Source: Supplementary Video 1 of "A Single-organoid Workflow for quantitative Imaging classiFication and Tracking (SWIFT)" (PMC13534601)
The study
The authors build an image-analysis pipeline for brightfield images of organoids and use it on mouse colon organoids (from wild-type C57Bl6/J crypts, embedded in Matrigel) cultured in media with different amounts of Wnt and R-Spondin1.

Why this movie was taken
It is a test of the pipeline's detection and segmentation steps on a timelapse. Colon organoids were grown for 2 days in Medium C (an expansion medium with lowered Wnt/R-Spondin1), then imaged every 2.5 h for 67.5 h (28 frames). It is a single brightfield panel with no fluorescent marker. Each timepoint was processed with YOLOv8, which puts a bounding box around each detected organoid (apparently the yellow boxes), and with the Segment Anything Model, which outlines it (apparently the orange-red contours). The colours are not labelled in the video caption. An optional step of the pipeline can exclude incomplete organoids at image edges. Clock in hours:minutes, starting at the first image; scale bar 250 µm.

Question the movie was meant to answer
How do individual organoids look over time, and how do the automatic boxes and outlines correspond to them in each frame?

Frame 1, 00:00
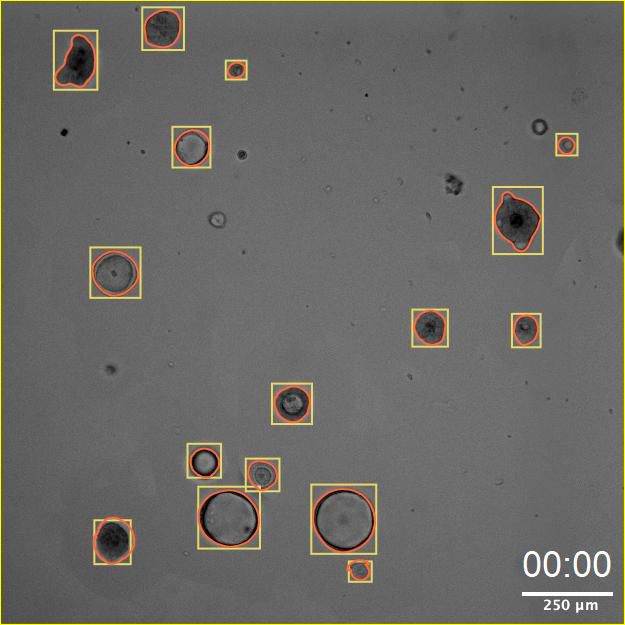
Each organoid is a closed sheet of mouse colon epithelium grown from crypt cells in Matrigel, with the cells' apical faces normally turned toward a central lumen. Lgr5-positive stem cells renew the sheet while Wnt and R-Spondin1 sustain them; as that support falls, more daughters differentiate into absorptive and secretory cells. Ion transport draws water into the lumen and inflates it, while shed cells and mucus can fill it. Medium C lowers but does not remove the Wnt/R-Spondin1 supply, so the movie can show how organoids sharing one medium diverge, and whether automatic boxes and outlines follow them.

After two days, the 16 boxed organoids are already in mixed states. Two have inflated into clear, thin-walled cysts about 170 µm across, and smaller cysts sit nearby. Another keeps a thick wall around a narrow lumen. Several are compact and dark, probably from thicker epithelium or material in the lumen, though brightfield cannot identify cell types. Two have broken spherical symmetry with short protrusions, possibly early crypt-like buds. The outlines mostly follow the outer epithelium, but one overshoots its dark organoid and box at lower left. A few small ring-like bodies, possibly young organoids, and a dark object cut by the right edge are unboxed.

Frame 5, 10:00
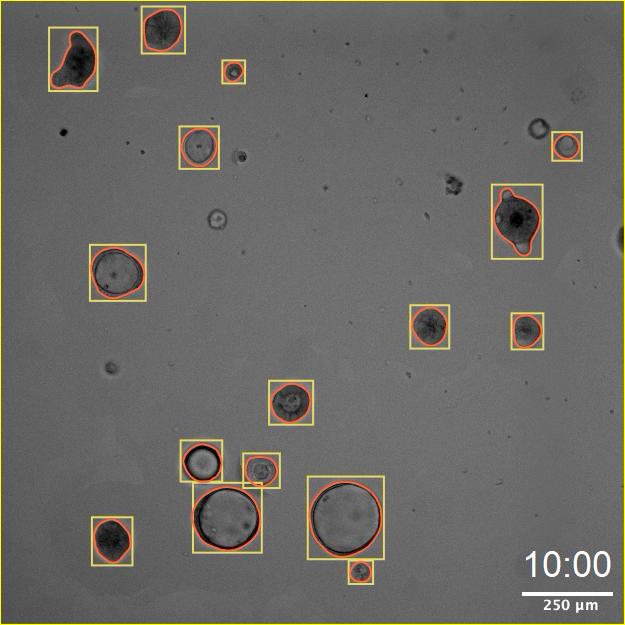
Over these ten hours the organoids keep diverging. Most clear cysts inflate: the largest widens from about 170 to 195 µm and its wall stays thin and round, which would raise its volume by roughly half. Fluid entry probably stretches the epithelium while dividing cells enlarge it, though brightfield cannot separate these contributions. A small organoid near the right edge widens by about half and becomes clearer, suggesting that its lumen is opening too. The upper-left cyst stays near 90-95 µm. The central thick-walled organoid's pale lumen widens until 07:30, then dims by 10:00 while its body still grows, so its lumen may be starting to close or fill.

The budded organoid instead extends both protrusions while its main body barely grows, and the crescent-shaped one lengthens its lower arm. This local outgrowth strengthens the idea of early crypt-like buds, but stem cells cannot be identified here. Radial creases sharpen in some compact organoids, perhaps where tall cells converge on a narrow lumen.

The same 16 organoids are boxed at 10:00, and the overshooting outline now fits. A tiny body beside the upper-left cyst gains a box at 05:00, without an outline, then loses it. A blurred ring beside the small right-hand organoid stays unboxed; it looks larger, but focus could explain that.

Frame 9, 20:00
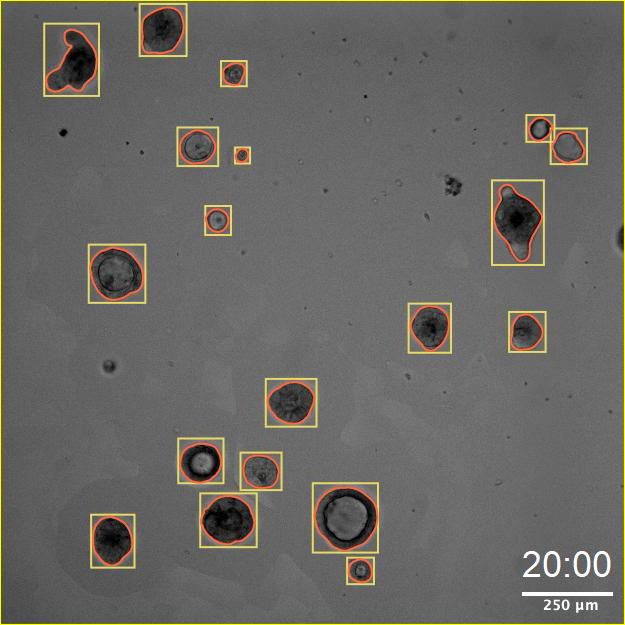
The large cysts reverse course: their lumens empty and their epithelium thickens, at different times. The lower-left cyst starts first, shrinking from about 185 to 145 µm and becoming dark and nearly lumenless by about 17:30. The largest follows after 15:00, falling from about 195 to 170 µm while a broad wall closes around a much smaller lumen. The small cyst beside the first and the oval one further left also thicken, but with little change in outer size. In the central organoid the remaining pale lumen disappears by about 17:30, yet its body keeps growing.

Cells relieved of luminal pressure probably recoil from flattened to taller, columnar shapes. Fluid could leave through a leak or through absorption by differentiating colonocytes; in other intestinal organoids, enterocytes mediate such lumen volume changes (PMC11999871). No rupture is visible here. The small right-hand organoid keeps inflating, so the response is not culture-wide. Both budded organoids lengthen their protrusions.

Outlined organoids rise to 19 as the right-hand ring and another small ring are picked up at 15:00 and the tiny body beside the upper-left cyst at 17:30. At 17:30 only, the dark object cut by the right edge also gets a box, but no outline.

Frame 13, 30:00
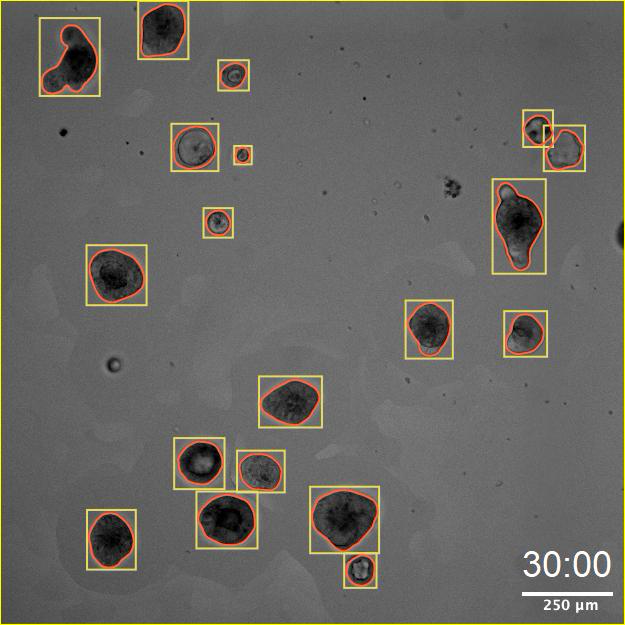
The wave of cyst closure reaches its remaining large members, and several compact organoids begin to grow along one axis. The largest organoid loses its clear lumen between 20:00 and 22:30, too fast for cell division alone, as its mean diameter falls from about 165 to 152 µm. Emptying a lumen roughly 110-125 µm across should leave a round organoid of about 135-145 µm, so fluid loss with wall recoil probably explains most of the closure; infolding, leftover fluid or retained cells and mucus could explain the rest. It then becomes dark, radially creased and angular, and regrows to about 159 µm. The oval organoid also darkens, with little change in size.

The central organoid stretches from about 125 to 160 µm while its width hardly changes, and two compact organoids on the right push out paler bumps, perhaps as new buds start. The established buds lengthen further. Meanwhile, the upper-left cyst widens from about 90 to 110 µm, so closure remains asynchronous.

The right-hand ring enlarges from about 57 to 71 µm, supporting a living organoid. Its larger neighbour still grows, but by 25:00 it carries a dent facing the ring, the first sign that the two touch. All 19 organoids stay outlined.

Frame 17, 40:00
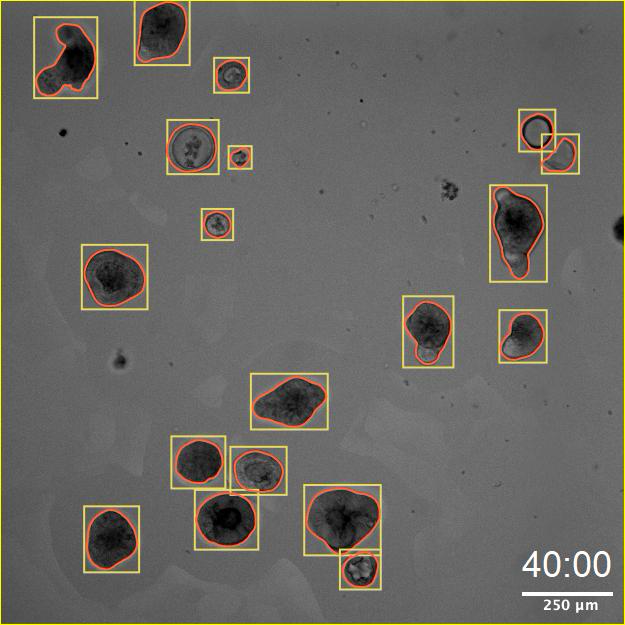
The compact organoids are now growing along chosen axes instead of inflating. The central one stretches from about 160 to 200 µm with little widening and tapers at both ends. On the right, the paler bump projects past a distinct neck, strengthening the case for a bud, and its neighbour's bump also extends. Localised proliferation and cell shape change probably drive this outgrowth.

The thick-walled cyst in the lower cluster loses its pale lumen, fading mainly after 35:00, yet its outer width does not fall. That does not argue against drainage: its lumen was only about 45 µm across, so emptying it would narrow the organoid by just 2-3 µm, which growth could hide. Fluid loss, wall thickening and luminal filling all remain possible. The largest organoid itself widens to about 200 µm as its creases deepen into lobes, favouring growth with epithelial folding.

The upper-left cyst still expands while dark clumps gather in its lumen, probably shed cells. Of the right-hand pair, the ring clears and rounds up to about 86 µm, while its larger neighbour peaks near 96 µm at 35:00, then shrinks to about 75 µm with its dented face flattened against the ring. The neighbour may be losing fluid, being squeezed, or both. All 19 remain boxed.

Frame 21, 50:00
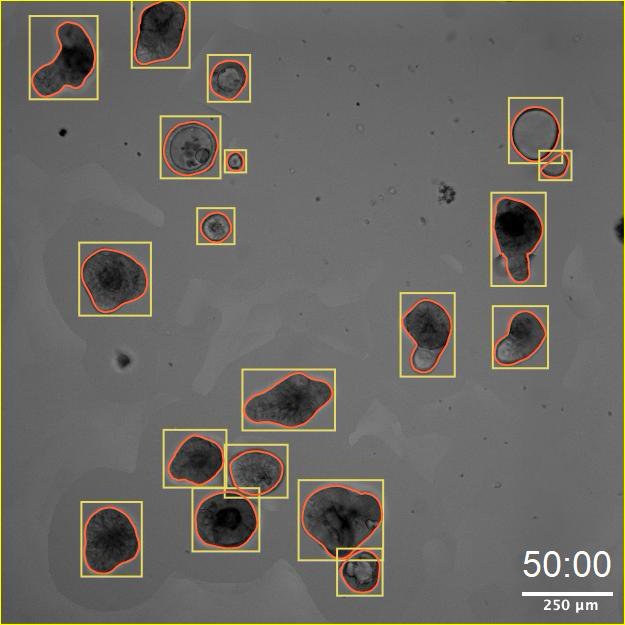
Two fates now separate the fluid-filled organoids from the budded ones. The small right-hand ring inflates fastest, from about 92 to 139 µm; if it is roughly spherical, its volume has more than tripled. Its wall stays thin, so fluid entry is probably the main driver. Its neighbour shrinks to a crescent against it. Compression, deflation, partial overlap or merging lumens could each explain that. Several smaller cysts also widen, so late inflation continues.

Axial growth persists: the central organoid lengthens from about 200 to 243 µm, and both pale buds on the right extend further. The round, dark organoid in the lower cluster becomes angular, and the largest bulges on its right side.

The established right-hand budded organoid differs: its body darkens and its upper bud blunts into it, while loose material gathers beside the lower neck. Bud resorption with cell shedding or damage is possible, but rotation could also hide the bud. Its outline grows spiky at 47:30 as it catches this material, then excludes most of it. All 19 remain boxed.

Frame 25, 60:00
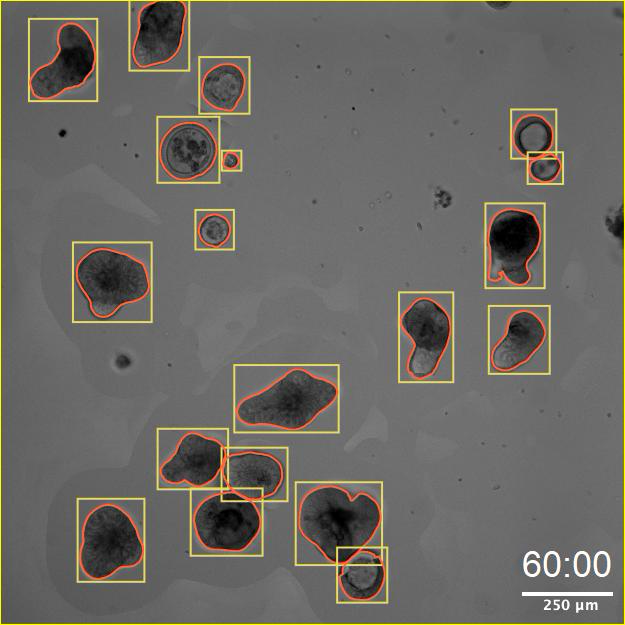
The right-hand ring now drains, repeating the closure the larger cysts underwent earlier. It reaches about 142 µm across at 52:30, then shrinks to about 105 µm by 60:00. Its epithelium thickens unevenly, first along the upper-left side, as its lumen contracts to about 78 µm. Here the outer width falls with the lumen, so fluid loss with wall recoil fits well, although no rupture is visible. As it shrinks, its crescent-shaped neighbour rounds up, which favours compression over the neighbour's own deflation or merging lumens. The cyst below the largest organoid widens from about 104 to 119 µm, so closure remains asynchronous.

Folding and budding spread: a cleft deepens between the largest organoid's lobes, the left angular organoid pushes out a pale bump, and the central one lengthens to about 275 µm.

The established right-hand budded organoid has lost its upper bud, and its lower bud shortens. The material beside the neck persists, so it may be attached tissue; its outline includes it inconsistently. All 19 remain boxed.

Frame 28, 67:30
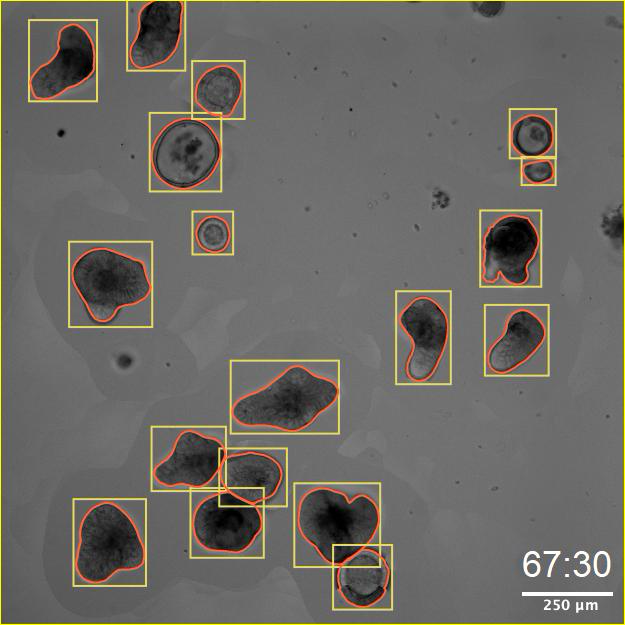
Fluid-driven inflation is still running in two cysts as the movie ends. The upper-left cyst widens fastest, from about 155 to 190 µm. If roughly spherical, that nearly doubles its volume in 7.5 h, too fast for division alone. Its wall looks thinner as it expands, as stretching would predict, while its debris, probably shed cells, draws together. The cyst below the largest organoid widens from about 119 to 140 µm. Its lower rim looks dark and thick but ends abruptly on both sides, so this may be a focus effect rather than local thickening, and its outline jumps there.

The right-hand ring has stopped draining, holding near 105-113 µm with a more even wall, and a dark clump, probably shed cells, appears in its lumen. Its neighbour flattens slightly on the side facing it, so contact may still shape it, although the ring barely grows.

Buds lengthen only slowly; the central organoid reaches about 290 µm. The right-hand budded organoid shortens and its edge turns ragged, favouring damage or shedding over rotation alone.

Boxes fall to 18: the tiny body beside the upper-left cyst loses its box by 62:30, looks cut to a crescent and is gone from the image at 67:30. A gap still separates it from the cyst at 65:00, so no fusion is seen; drifting out of the plotted focus is as likely as loss.

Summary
Each organoid is a closed colon epithelium whose shape depends on fluid entering or leaving its lumen, and on cell division and shape change in its wall. Wnt and R-Spondin1, lowered but present here, sustain its stem cells. Until about 10:00 the large cysts inflated while two organoids already bore protrusions. Lumens then closed asynchronously: the central organoid's and the lower-left cyst's by 17:30, the largest by 22:30 and a thick-walled one after 35:00. The two largest cysts shrank as they closed, so fluid loss with wall recoil probably explains most of it. Smaller lumens closed without measurable shrinkage, where drainage, thickening or filling cannot be told apart. From about 20:00, compact organoids elongated and pushed out bumps. The central one lengthened from about 125 to 290 µm, the largest became lobed, and the dark lower-left organoid doubled its mean diameter, from about 95 to 190 µm. Late inflation continued elsewhere: the right-hand ring peaked near 142 µm at 52:30, then drained, and the upper-left cyst was still expanding at 67:30. One budded organoid regressed after 40:00, probably through damage.

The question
The movie answers this partly. It shows clearly that individual organoids follow different courses in one medium: clear cysts at 00:00, closing cysts at 20:00, buds and elongated bodies at 40:00 to 67:30. Boxes stay with nearly every organoid, numbering 16 at 00:00, 19 from 20:00 and 18 at the end, after one tiny body is lost. Outlines usually follow the outer epithelium, including buds. Weak spots are small organoids missed at 00:00, one overshooting contour then, inconsistent inclusion of loose material from 47:30, and a contour that cuts across the cyst below the largest organoid at 55:00 and stays notched afterwards. Two boxes appear for one frame without an outline: the tiny body at 05:00 and the object cut by the right edge at 17:30. The organoid cut by the upper edge stays boxed. Without manual outlines or printed identities, accuracy and tracking cannot be scored.

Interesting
Lumen closure often precedes folding or budding. The central organoid lost its lumen by 17:30 and then elongated, the largest closed by 22:30 and then became lobed, and the left oval organoid closed before pushing out a bump. In other intestinal organoids, lumen volume reduction at the onset of morphogenesis is required for crypt budding (PMC11999871). I am moderately sure of the sequence but not the cause, because the lower-left cyst closed early and stayed round. Test: block or stimulate fluid secretion (CFTR inhibitor, forskolin) and score budding.

The right-hand ring and its neighbour change size in opposite directions. As the ring swells from about 71 to 147 µm in mean diameter (35:00 to 52:30), its neighbour shrinks from about 96 to 64 µm, and it rounds up again as the ring drains. Squeezing within the gel is the simplest reading, but the dent at 25:00 came before the fast swelling, and the neighbour could also be losing fluid by itself. My confidence is moderate. Test: puncture the ring and see whether the neighbour rebounds.

Several buds are paler than their bodies, clearly so in the two compact right-hand organoids at 40:00 to 50:00. Buds could hold proliferating, crypt-like cells while bodies differentiate or accumulate shed cells, but thickness alone could explain it. My confidence is low. Test: Lgr5 reporter, EdU and Krt20 staining, with confocal sections.

Flat zones with sharp edges surround the lower-left organoids, already faintly at 00:00. They resemble the clean cuts seen across the tiny body and one cyst late on, so merged focal planes probably explain them better than migrating cells. My confidence is low. Test: inspect the raw focal planes.

